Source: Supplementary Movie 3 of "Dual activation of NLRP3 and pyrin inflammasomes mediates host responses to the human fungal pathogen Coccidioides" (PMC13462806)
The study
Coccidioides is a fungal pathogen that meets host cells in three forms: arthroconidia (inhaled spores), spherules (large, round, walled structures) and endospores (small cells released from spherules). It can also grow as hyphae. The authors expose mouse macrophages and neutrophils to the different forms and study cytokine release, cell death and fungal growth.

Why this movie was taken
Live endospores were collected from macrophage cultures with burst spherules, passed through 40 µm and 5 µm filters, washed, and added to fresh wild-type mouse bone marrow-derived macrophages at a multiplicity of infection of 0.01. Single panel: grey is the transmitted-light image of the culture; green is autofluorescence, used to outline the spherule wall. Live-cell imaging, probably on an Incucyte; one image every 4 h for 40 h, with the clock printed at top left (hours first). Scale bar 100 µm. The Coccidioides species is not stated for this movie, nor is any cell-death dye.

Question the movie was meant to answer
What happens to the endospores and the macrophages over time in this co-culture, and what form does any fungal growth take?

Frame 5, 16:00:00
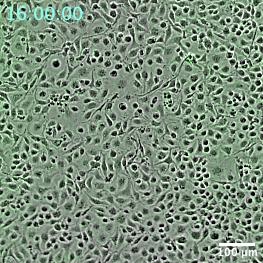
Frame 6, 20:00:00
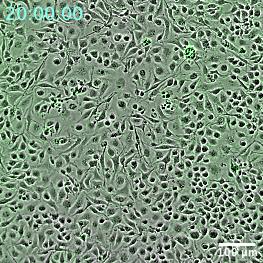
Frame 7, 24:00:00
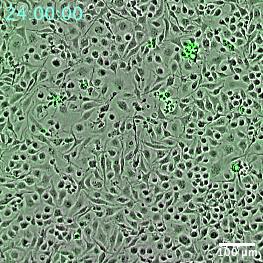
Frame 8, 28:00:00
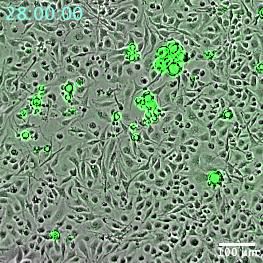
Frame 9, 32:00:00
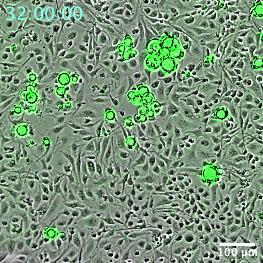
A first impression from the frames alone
Apparent growth burst between 24 and 28 h, much faster than the later growth. Seen: at 24 h the clusters contain small dark bodies with cores of roughly 10 µm and modest signal. At 28 h they contain sharp-bordered spherules, the largest about 40 µm, with near-saturated autofluorescence. Later, separate spherules only about double in volume per 4 h. Inference: endospores may pass a switch into rapid swelling and wall deposition, perhaps on leaving a confined compartment. The dark cores may understate the true diameter at 24 h, and a few large bodies could have been hidden, so the size of the jump is uncertain.

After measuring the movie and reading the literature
Spherule "growth burst" not specific to 24-28 hours
Fungal cells get strikingly larger and brighter between 24 and 28 hours, but in 10 of 11 later 4-hour steps small separate spherules also at least doubled in volume (8 of 11 grew more than 2.5-fold), so fast growth is not confined to that interval, although a modest extra spurt then cannot be excluded.

Two tests the claim needs could not be done: following packed cluster bodies individually from 24 to 28 h, and checking raw acquisition times. Size-matched growth for that interval therefore rests on one spherule.

The visible jump is real. Bright-green area rises from 235 to 2733 pixels, against 9 to 235 before and 2733 to 4589 after. Both cluster envelopes followed grow most in this step, 3.7 and 4.2 times in area, then 1.3 and 1.6 times. Background green is steady, so a gain step is unlikely.

The contrast with later growth does not hold as written. Among 11 later 4 h intervals, in 7 separate spherules starting at 14-23 µm, 10 at least doubled in volume and 8 exceeded 2.5-fold, up to 4.4-fold. Fast steps occurred at 28-32 and 32-36 h. Most spherules slow near 35-40 µm, with one exception. Fast growth is thus not confined to 24-28 h. I read the eruption as staggered, size-dependent growth crossing the visibility limit.

Evidence against this reading must be counted. The one body measurable at 24 h grew from 21 to 34 µm, a 4.3-fold volume gain, above all six later intervals starting at 20-23 µm. A one-pixel error gives about 2.9 to 6.6-fold, so the excess is unresolved. It was also dimmer at 24 h than all seven later bodies of its size. With the clusters, this leaves room for a modest early spurt.

The interval is technically special too. The field shifts 62 µm exactly then, and macrophages rearrange more than usual even far from spherules. The plate was probably moved; a longer true interval is possible but unproved.

Movie 2, begun from arthroconidia, shows an equally abrupt appearance at 32-40 h. From 40 to 48 h, 6 of 6 smaller spherules kept growing and 5 of 5 larger ones were near plateau. Its first step was nevertheless the largest, from starting sizes I could not resolve.

A switch triggered by leaving a compartment is untested: no compartment, escape or marker is seen. The source paper already reports rapid transition from this movie, 'within 24 h', though obvious spherules carry the 28 h stamp here. Fig. 6 has no growth curve, and Fig. 5I shows near-plateau areas at 40-56 h from arthroconidia. The nearest outside paper, PMC13251436, images arthroconidia hourly with macrophages but gave no diameter-time curve in the passages read.

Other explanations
1. Plate handled, or real interval longer than 4 h, between frames 7 and 8. For: 62 µm shift and extra macrophage rearrangement, also away from spherules, between one and two ordinary post-28 h intervals. Against: re-seating or focus gives the same; stamps are regular; in Movie 2 the jump interval shows no clear excess far from spherules (0.36 against 0.376 and 0.391 before; 0.507 after). Contributor 35%; whole cause 10%.
2. A real spurt, either synchronous at 24-28 h or at an early size in each spherule. For: S1 above 6 of 6, both clusters, Movie 2's first step. Against: 8 of 11 later intervals are also fast; n=1 size-matched. About 20%. The specific version, a switch on leaving a compartment, has no supporting measurement: no compartment, escape event or marker is resolved; about 5% within this.
3. Display or gain change. Against: background steady, phase outlines enlarge too. About 3%.
4. Large bodies moving in from elsewhere. For: S3, S6 and S8 have no clear 24 h precursor. Against: S1 and both clusters have precursors at matching positions. About 5%, some sites only.

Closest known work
Nearest: PMC13462806 (source, opened). Same movie; reports rapid endospore-to-spherule transition. What is left as new is only descriptive: per-spherule sizes over 28-40 h for 8 spherules, and the plate shift.
PMC13251436 (opened, passages): hourly imaging of arthroconidia with BMDMs; mean spherule 54 µm (MOI 0.01) or 29 µm (MOI 0.1) on day 3; says macrophage-endospore interaction remains to be explored; no diameter-time curve in passages read. Different starting form.
PMC12077801 (opened, passages): arthroconidia without host cells; isotropic swelling at 8 h, spherules by day 1, growth until day 3. Same kind of swelling, coarse timing.
PMC11774042 (opened, passages): optimised spherulation and endospore release; no hour-scale growth rate in passages read.
PMC9145405 (opened, passages): OD growth curves and end diameters of another strain.
PMC11776725 (abstract opening only): hourly imaging with BMDMs.

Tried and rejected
First registration (±14 px) falsely suggested a different field (r 0.05); ±45 px found the (9,-20) shift. An edge-gradient diameter fit failed on several bodies; a dark-ring fit checked by overlay replaced it, with poor fits (S2 at 28 h, S1 at 40 h, cluster bodies at 36 h) left out. A decorrelation model hinted at a 2-3x longer gap at the jump in both movies; patches far from spherules showed a smaller excess in Movie 3 and no clear one in Movie 2, so missing time is not claimed. Gain change rejected on steady background. Not run: a second size measure for S1 and single-body tracking in clusters, which 2.8 µm pixels would not settle.

